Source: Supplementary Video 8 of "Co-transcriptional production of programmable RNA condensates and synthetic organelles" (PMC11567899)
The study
The authors design four-armed RNA "nanostars", transcribed from DNA templates by T7 RNA polymerase, and test how they assemble in bulk solution and in "synthetic cells". These are water-in-oil droplets holding the transcription mix; there are no living cells. Arms end in kissing loops meant to pair only with loops of the same design.

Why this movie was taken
Two designs, A and B, are transcribed together in droplets, with one or both made non-sticky (overbar; kissing loops replaced by scrambled sequences). Left: A with non-sticky B. Middle: non-sticky A with B. Right: both non-sticky. Template ratio is 1 in each. Red is malachite green bound to an aptamer in A; cyan is DFHBI bound to the Broccoli aptamer in B; overlap looks whitish. Contrast-enhanced epifluorescence, 30 °C. Methods give imaging every 15 min for 10 h, then every 30 min; the printed clock runs from 00:15 to 48:30 (h:min) and counts from the start of imaging, 1–2 h after mixing. Scale bars 50 µm.

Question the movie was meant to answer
How does each RNA distribute inside the droplets over time, and does this depend on which design has working kissing loops?

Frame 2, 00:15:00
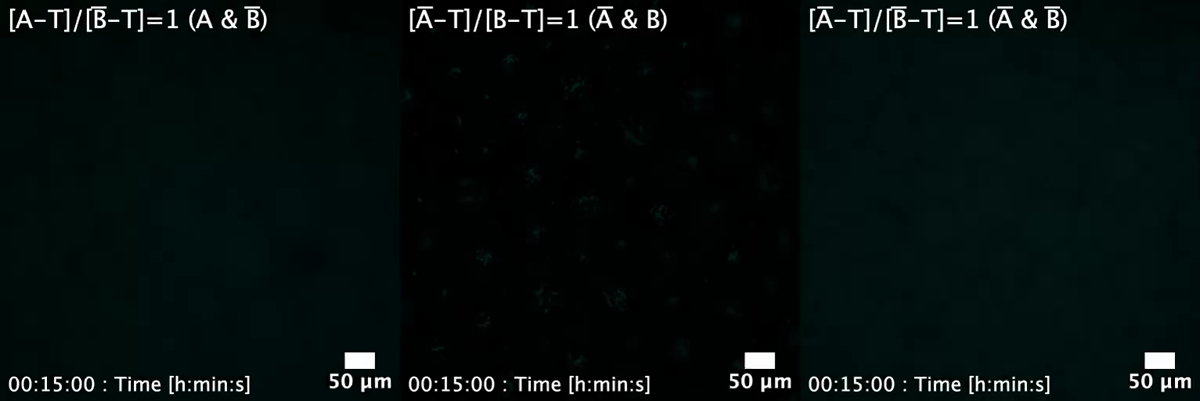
Each droplet is a sealed transcription reaction in which T7 RNA polymerase copies two DNA templates into RNAs that fold into four-armed nanostars as they are made. Palindrome-like loop pairing between arms of the same design should let each star bind several neighbours, so once enough RNA accumulates, a sticky design can separate from solution into RNA-rich condensates. Scrambled loops remove that valence while leaving the star and its dye-binding aptamer, so a non-sticky design reports where RNA goes without self-association. The three mixtures therefore ask whether condensation follows the working loops, and whether a non-sticky partner is excluded from or drawn into the other's condensate.

Sticky B has just become visible as condensates: where it is paired with non-sticky A, nothing shows at 00:00, but 15 min later DFHBI–Broccoli signal gathers in small, irregular, branched clusters, several within one droplet, against a dark surround. They may have nucleated a little earlier and only now passed the display threshold. The ragged shapes suggest small domains that have touched but not yet fused and rounded. With sticky A plus non-sticky B, and with both non-sticky, faint, even DFHBI signal rises from almost nothing over the same 15 min, without resolvable condensates or droplet outlines, as expected if Broccoli RNA is building up in solution. Malachite green is barely detectable anywhere, so the position of A cannot yet be judged.

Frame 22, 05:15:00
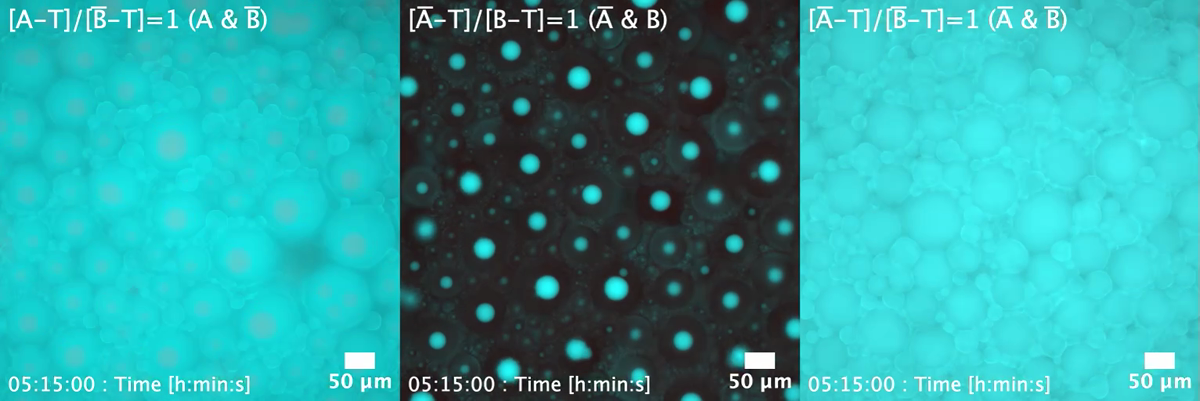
Sticky B behaves as a slow, viscous liquid. In droplets with non-sticky A, its branched clusters draw together into spiky bodies by about 1 h, lose most of their spikes by 2–3 h and become smooth spheres by about 4.5 h, usually one large condensate per droplet. Surface tension probably drives this rounding, slowed by the time kissing loops take to break and re-pair. Typical condensates widen from about 17 µm at 1.5 h to 26 µm at 5.25 h, consistent with continued transcription feeding them. The surrounding solution stays low in DFHBI–Broccoli but gains faint malachite green, hinting that non-sticky A remains outside.

Sticky A condenses too and coarsens by fusion. Faint malachite green spots are detectable from about 1 h, often several per droplet by 1.5 h; earlier ones could be too dim to see. In one large droplet four spots join in pairs, then into an elongated body, and round into one sphere by 5.25 h, and several other droplets show similar mergers. A is therefore liquid as well. Non-sticky B fills these droplets, and its DFHBI signal is already a few percent lower over the A condensates than beside them, so their mixed look comes at least partly from B above and below.

With both non-sticky, DFHBI signal rises evenly without condensates, so RNA accumulation alone is insufficient. This rise suggests that diffuse signal is now largely Broccoli RNA.

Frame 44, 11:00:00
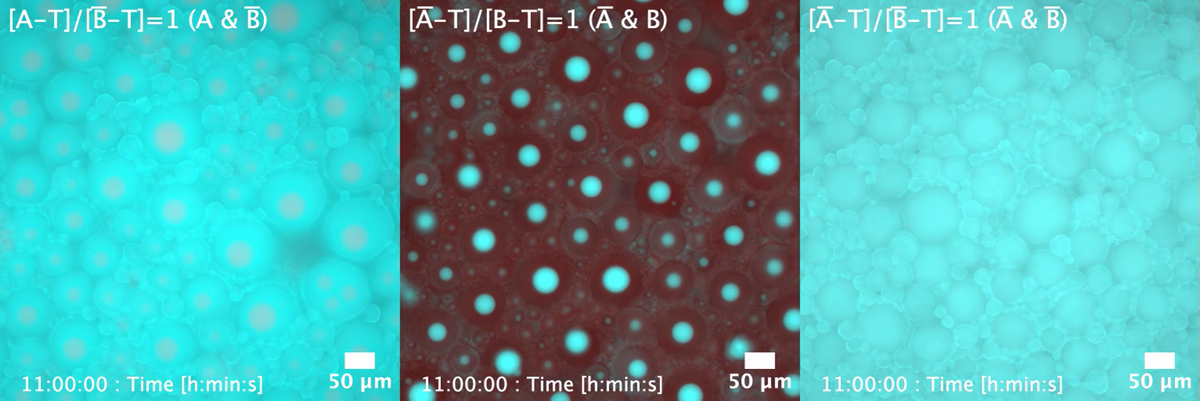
Non-sticky A accumulates while sticky B holds its own condensates, so the two RNAs now occupy different places. In those droplets malachite green rises steadily in the solution, and from about 6 h it is slightly lower over most B condensates than just beside them. Without working loops, A probably gains too little by entering the B network; overlying solution prevents saying how little enters.

The B condensates are still liquid: a small one touching a larger neighbour at about 9 h is a bulge by 9:45 and fully absorbed by 11 h. Most others widen by only about 10%, nearly all before 9 h. DFHBI signal also stops rising at about 8 h in all three mixtures and malachite green gain slows to about half or less, so transcription is probably slowing, perhaps as substrates run down.

Sticky A condensates finish their last clear mergers: one pair has become a single sphere by about 6.5 h and another by about 7–8 h. They also stop enlarging at about 6–7 h. Most droplets now hold one, but a few keep two or three, which may lie at different heights or simply not meet. With both non-sticky, malachite green joins DFHBI in an even signal, still without condensates: A accumulates there too but remains dissolved.

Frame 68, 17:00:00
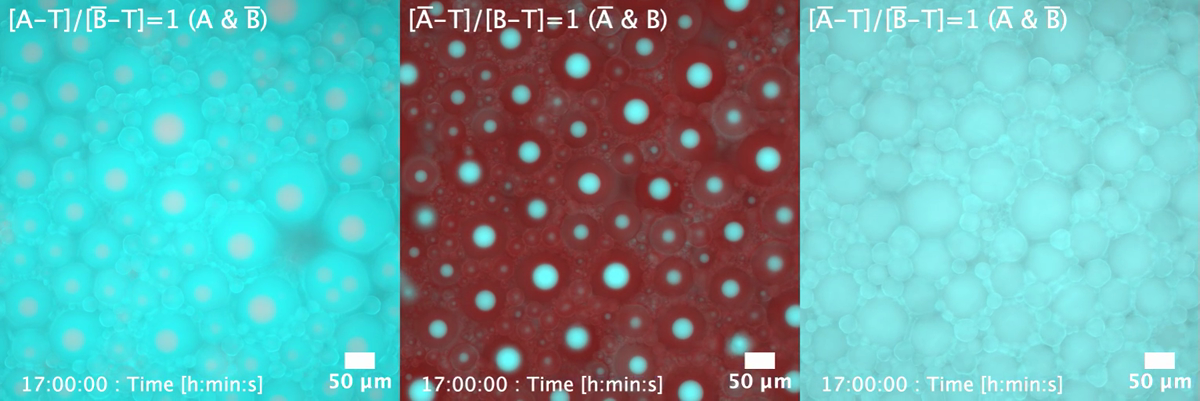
Sticky B and non-sticky A remain in separate phases, and the B condensates are still liquid. One small B condensate drifts toward a larger neighbour in the same droplet, appears as a bulge on it at 16 h and is absorbed by 17 h. Most other B condensates barely change size, yet malachite green keeps rising in the solution around them, now less than half as fast as at 5 h. The slower rise still fits transcription running down; what remains could be a trickle of new A or already-made A slowly folding and binding dye.

Sticky A condensates also gain malachite green without enlarging, while DFHBI stays about 5–7% lower over them than in the surrounding solution. Non-sticky B is therefore probably at least partly excluded, mirroring the other mixture. Several A condensates in one droplet stay separate.

With both non-sticky, A and B remain dissolved as the balance shifts further toward malachite green. DFHBI signal dims by only about 2%, perhaps from bleaching, dye loss or RNA degradation.

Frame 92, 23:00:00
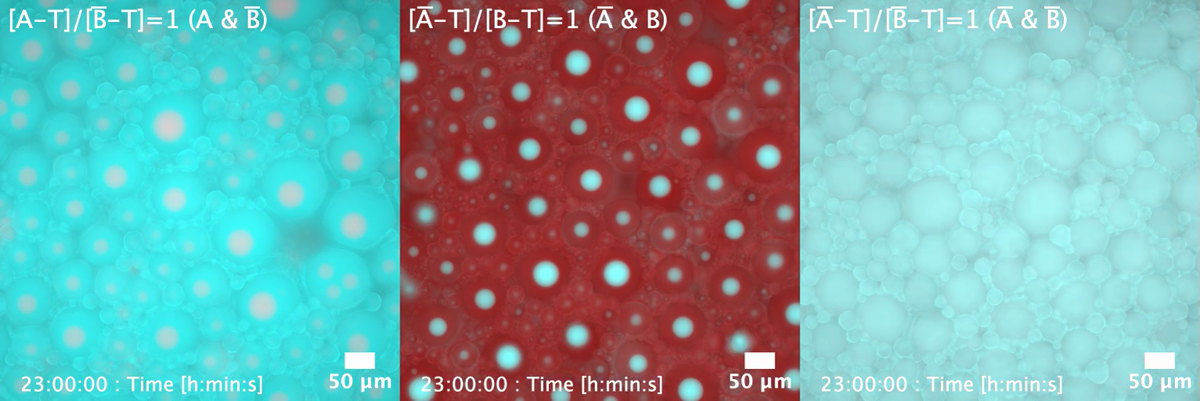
The mixtures have nearly stopped reorganising: RNA positions are set, and mainly the dye signals still shift. Sticky B condensates keep their size and place with no visible fusion, so little net B is probably joining them. Malachite green still rises in the solution around them and stays about 5% lower over them, so non-sticky A remains outside for hours, as expected for exclusion by the B network rather than slow entry.

Sticky A condensates also keep their size while their malachite green signal rises by about a sixth; DFHBI around them falls by only about 1%, so their shifting dye balance comes almost entirely from malachite green. Three A condensates in one droplet remain apart, although in projection the nearest two are only a few micrometres from touching. They may lie at different heights, or coarsening there may have stalled for another reason.

With both non-sticky, malachite green climbs by nearly a fifth while DFHBI stays essentially level, so the even signal loses its DFHBI dominance without much loss of Broccoli signal. No condensates appear, making merely delayed nucleation less likely. Inside the B condensates DFHBI slips by only about 2%, and almost none of it is display-limited, so no mixture shows the larger loss expected from rapid RNA breakdown.

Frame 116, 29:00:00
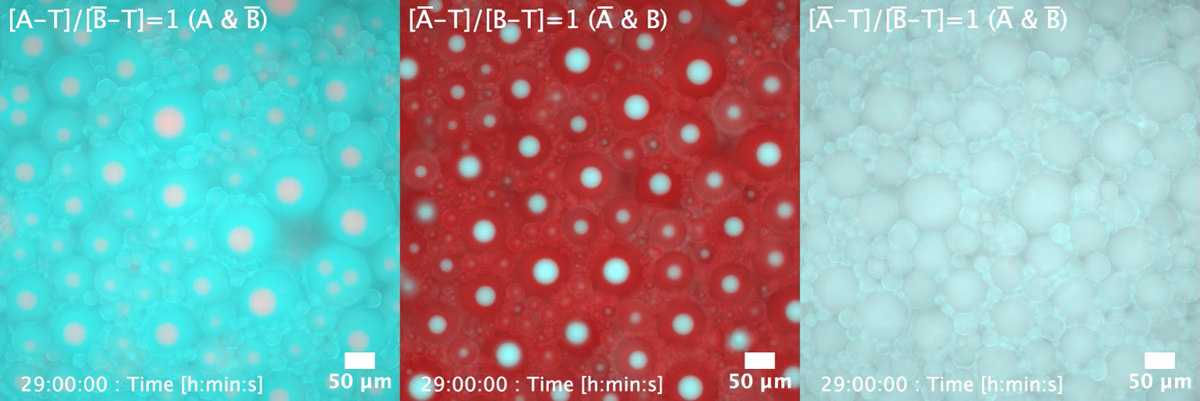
All three mixtures hold their arrangement, so condensation still follows whichever design has working kissing loops. Sticky A and sticky B condensates keep their size with no visible fusion, and the three A condensates in one droplet remain separate.

The dye signals keep drifting. Malachite green still rises around the B condensates, and in the other mixture it rises by about the same proportion inside the A condensates and in the solution around them, without enlarging them. Signal gain without growth, shared by both phases, fits slow folding or dye binding by existing A better than much new sticky A joining the condensates.

B condensates also look slightly paler, the smaller ones more so. This is probably not A entering: malachite green over them rises in step with the surrounding solution and stays about 5% below it, as expected when A solution above and below adds signal to a phase that excludes much of it. A slight DFHBI loss also contributes. Partial entry at a constant level cannot be ruled out.

With both non-sticky, DFHBI fades by about 2% while malachite green gains about 15%, and the RNAs stay dissolved, strengthening the case that working loops, rather than waiting time, are what is missing.

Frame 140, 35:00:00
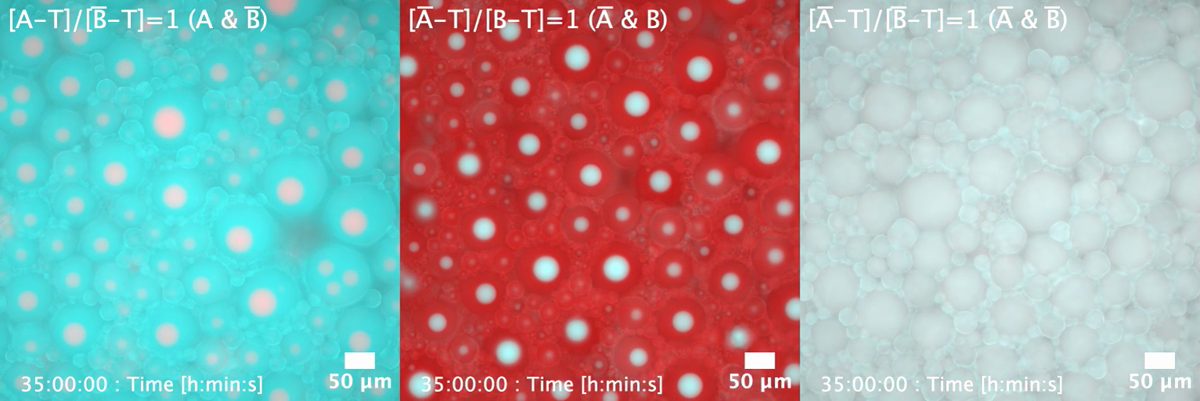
All three mixtures keep the same organisation, with only the dye balance drifting. Sticky A and sticky B condensates stay round and hold their size without visible fusion or dissolution, and the three A condensates sharing one droplet are still separate. Enough kissing loops therefore remain intact to hold each network together.

Non-sticky A's malachite green signal brightens further around the B condensates, whose edges stay sharp. The smaller B condensates look greyer, probably mostly from A solution above and below them, though slight A entry cannot be ruled out.

With both non-sticky, the signal shifts from pale DFHBI-dominated toward neutral grey as malachite green gains, and still no condensate forms. This gain, together with stable condensates elsewhere, weakens the earlier suggestion of general RNA degradation. A change specific to DFHBI–Broccoli, such as bleaching or dye loss, now fits its relative decline better, although selective loss of B RNA remains possible.

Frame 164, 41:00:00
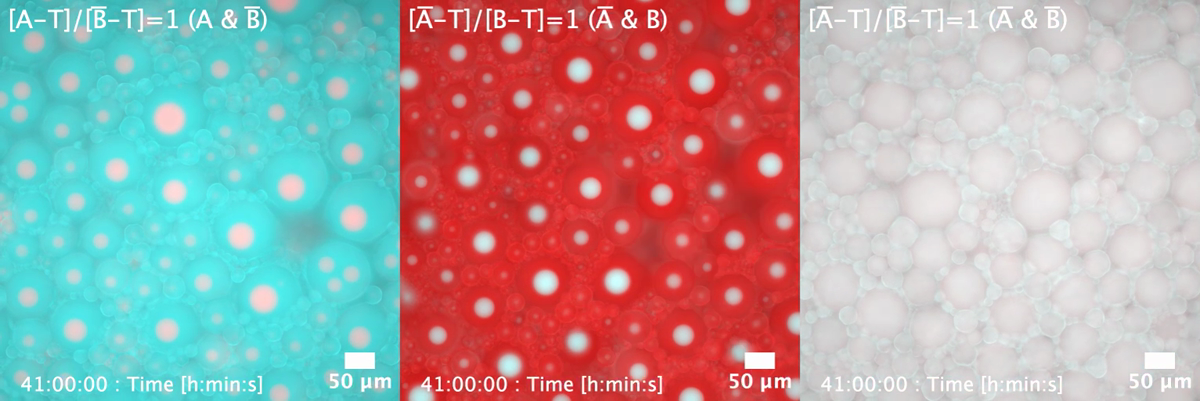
The condensates keep their organisation while the droplets carrying them begin to shift. With sticky B, nearly the whole field moves about 23 µm in one direction, almost all of it in the last two hours, so bulk flow of the emulsion or sample movement is the likelier main cause. Neighbours move only a few micrometres relative to one another, except near the middle, where one droplet slides roughly 20 µm away between 40:30 and 41:00 and opens a gap; that is a local packing rearrangement, perhaps from oil drainage or evaporation. Each B condensate travels with its droplet and stays round and similar in size, without visible fusion or dissolution. Some blur, probably because their droplets left the focal plane. Non-sticky A still surrounds the B condensates.

Sticky A condensates also hold their size and barely move, and the three in one droplet remain apart, so coarsening is still stalled.

With both non-sticky, malachite green now equals and slightly passes DFHBI on the display, most visibly in the larger droplets, while small droplets and the spaces between lag. Longer light paths through big droplets, or differences in their RNA or dye content, could explain this. Within each droplet the signal shows no condensates, so A and B remain dissolved.

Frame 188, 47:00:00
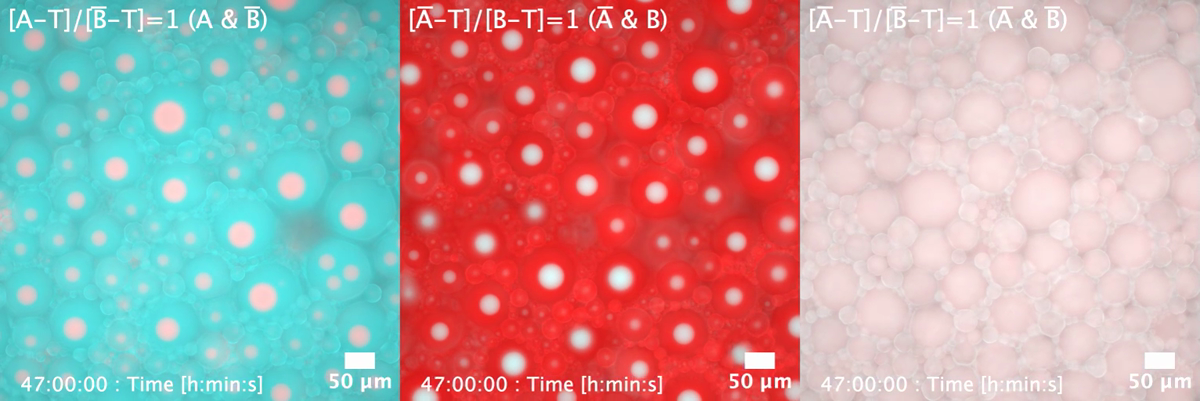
Condensation still follows the working loops after nearly two days, and no RNA visibly changes phase. Sticky A condensates keep their size and round shape while gaining a little malachite green, and the three sharing one droplet remain separate. Non-sticky B still fills the solution around them.

With sticky B, the emulsion lurches between 44:30 and 45:00: most droplets jump about 19 µm together and then drift part of the way back, and some neighbours end up 10–16 µm displaced relative to the rest. One droplet near the middle vanishes with its B condensate in that step and leaves a dim, blurred gap, while a nearby condensate turns fuzzy. The droplet probably left the focal plane or was lost from the layer; a sudden loss together with its droplet is not RNA dissolution. The other B condensates travel intact. Non-sticky A's malachite green still rises around them and stays about 5% lower over them, so the shift of the B condensates toward equal dye signals reflects overlying A and some DFHBI loss more than A entry.

With both non-sticky, malachite green now clearly exceeds DFHBI on the display, in small droplets as well as large ones, but no condensates appear. The continuing dye drift therefore occurs without condensation, separating a change in reporter balance from a change in RNA organisation.

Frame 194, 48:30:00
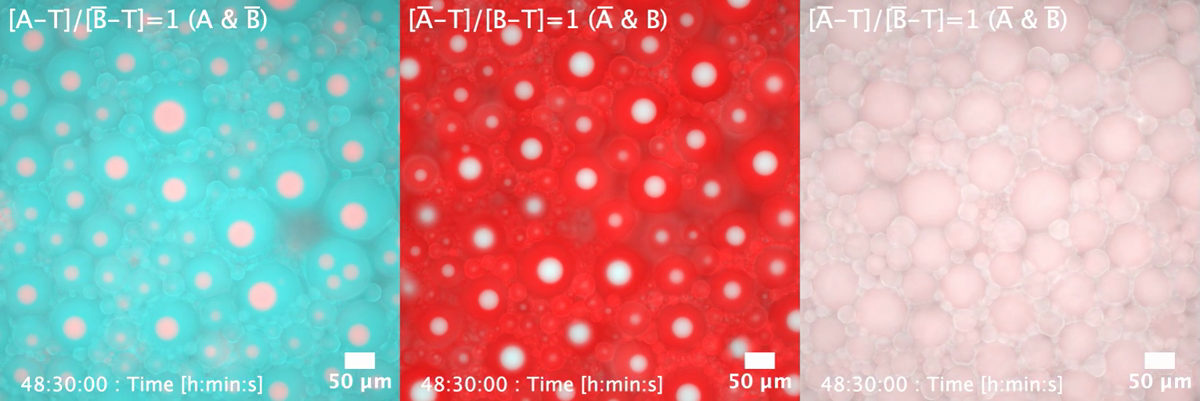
The system ends with the same rule it has followed throughout: each sticky design holds its own condensates while its non-sticky partner stays mostly in the solution around them. Sticky A and sticky B condensates keep their size and round shape over these 90 minutes without visible fusion or dissolution, and the A condensates sharing one droplet remain separate. With both loops scrambled, malachite green gains only marginally, though parts of that mixture have reached the top of the display range, and A and B stay dissolved.

The sticky B droplets move about 10 µm in nearly the same direction, with neighbours keeping their spacing to within about 2 µm and carrying their condensates with them. This shared motion fits bulk flow of the emulsion or sample drift.

Together, the mixtures show that working loops decide which RNA condenses, and that sharing a droplet with the other condensate is not enough to draw a non-sticky star in strongly. Low-level entry remains unresolved, because epifluorescence adds signal from solution above and below each condensate.

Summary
T7 RNA polymerase fills each droplet with four-armed RNA nanostars, and a design condenses only when its kissing loops can link many stars into a network. Sticky B shows nothing at 00:00 and branched clusters at 00:15. These draw together and round into smooth spheres by about 4.5 h, usually one large condensate per droplet, as expected for a viscous liquid pulled round by surface tension. Fusions completed at about 11 and 17 h show that these condensates stay liquid. Sticky A spots are detectable from about 1 h, often several per droplet, and also fuse, leaving mostly one sphere per droplet by about 5–8 h. With both loops scrambled, RNA signal builds up without condensates to 48:30.

DFHBI stops rising at about 8 h in all three mixtures, malachite green gain slows to about half or less, and condensates stop growing by about 6–9 h, so transcription is probably running down then. From about 17 h the arrangement is essentially fixed. Malachite green keeps gaining, and DFHBI falls slowly (under 10% from its peak) where B is dissolved and, by a little more, inside B condensates, without matching growth or dissolution. After about 39 h the sticky B droplets shift, mostly together; between 44:30 and 45:00 they jump about 19 µm and one droplet leaves view with its condensate.

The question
Distribution depends on which design has working loops. Sticky A condenses while non-sticky B fills the surrounding solution; sticky B condenses while non-sticky A surrounds it; with neither sticky, both stay dissolved. The movie answers this clearly for condensation: 11:00 shows all three outcomes, and 29:00 to 48:30 show that they persist.

It answers only partly how completely the non-sticky partner is excluded. Malachite green is about 5% lower over B condensates than beside them, and DFHBI about 5–7% lower over A condensates; both dips are steady from about 11 h. They point to exclusion, and the steady ratio argues against slow entry, but epifluorescence adds signal from solution above and below, so partial entry remains possible. Confocal sections with calibrated dyes would be needed to measure partitioning. The mixture with both designs sticky is not in this movie; in the companion Video 7, malachite green-rich and DFHBI-rich condensates stay distinct.

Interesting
First, B condensates appear before A and start as branched clusters. B may be transcribed or folded faster, or its loops may bind differently. In companion Video 6, with each design alone, A is again detected later, but weak malachite green signal could hide early A there too. Swapping aptamers between designs and measuring RNA yield would test this.

Second, malachite green rises for more than a day while condensates hardly grow, by similar proportions inside A condensates and in the solution. Slow folding or dye binding by existing A seems likelier than much new sticky A. In Video 6, malachite green from sticky A alone even falls and recovers between about 17 and 48 h, so it is not a simple count of RNA. Adding DNase midway, measuring RNA on gels, adding fresh dye and varying the light dose would separate these causes.

Third, A condensates fuse readily in the first 8 h, yet three in one droplet stay apart to the end, the nearest only a few micrometres from touching in projection. They may lie at different heights, or A may become too viscous to join; related kissing-loop RNA condensates fuse only over hours (PMC11289419). Confocal stacks, optical tweezers and photobleaching recovery at early and late times would distinguish these.

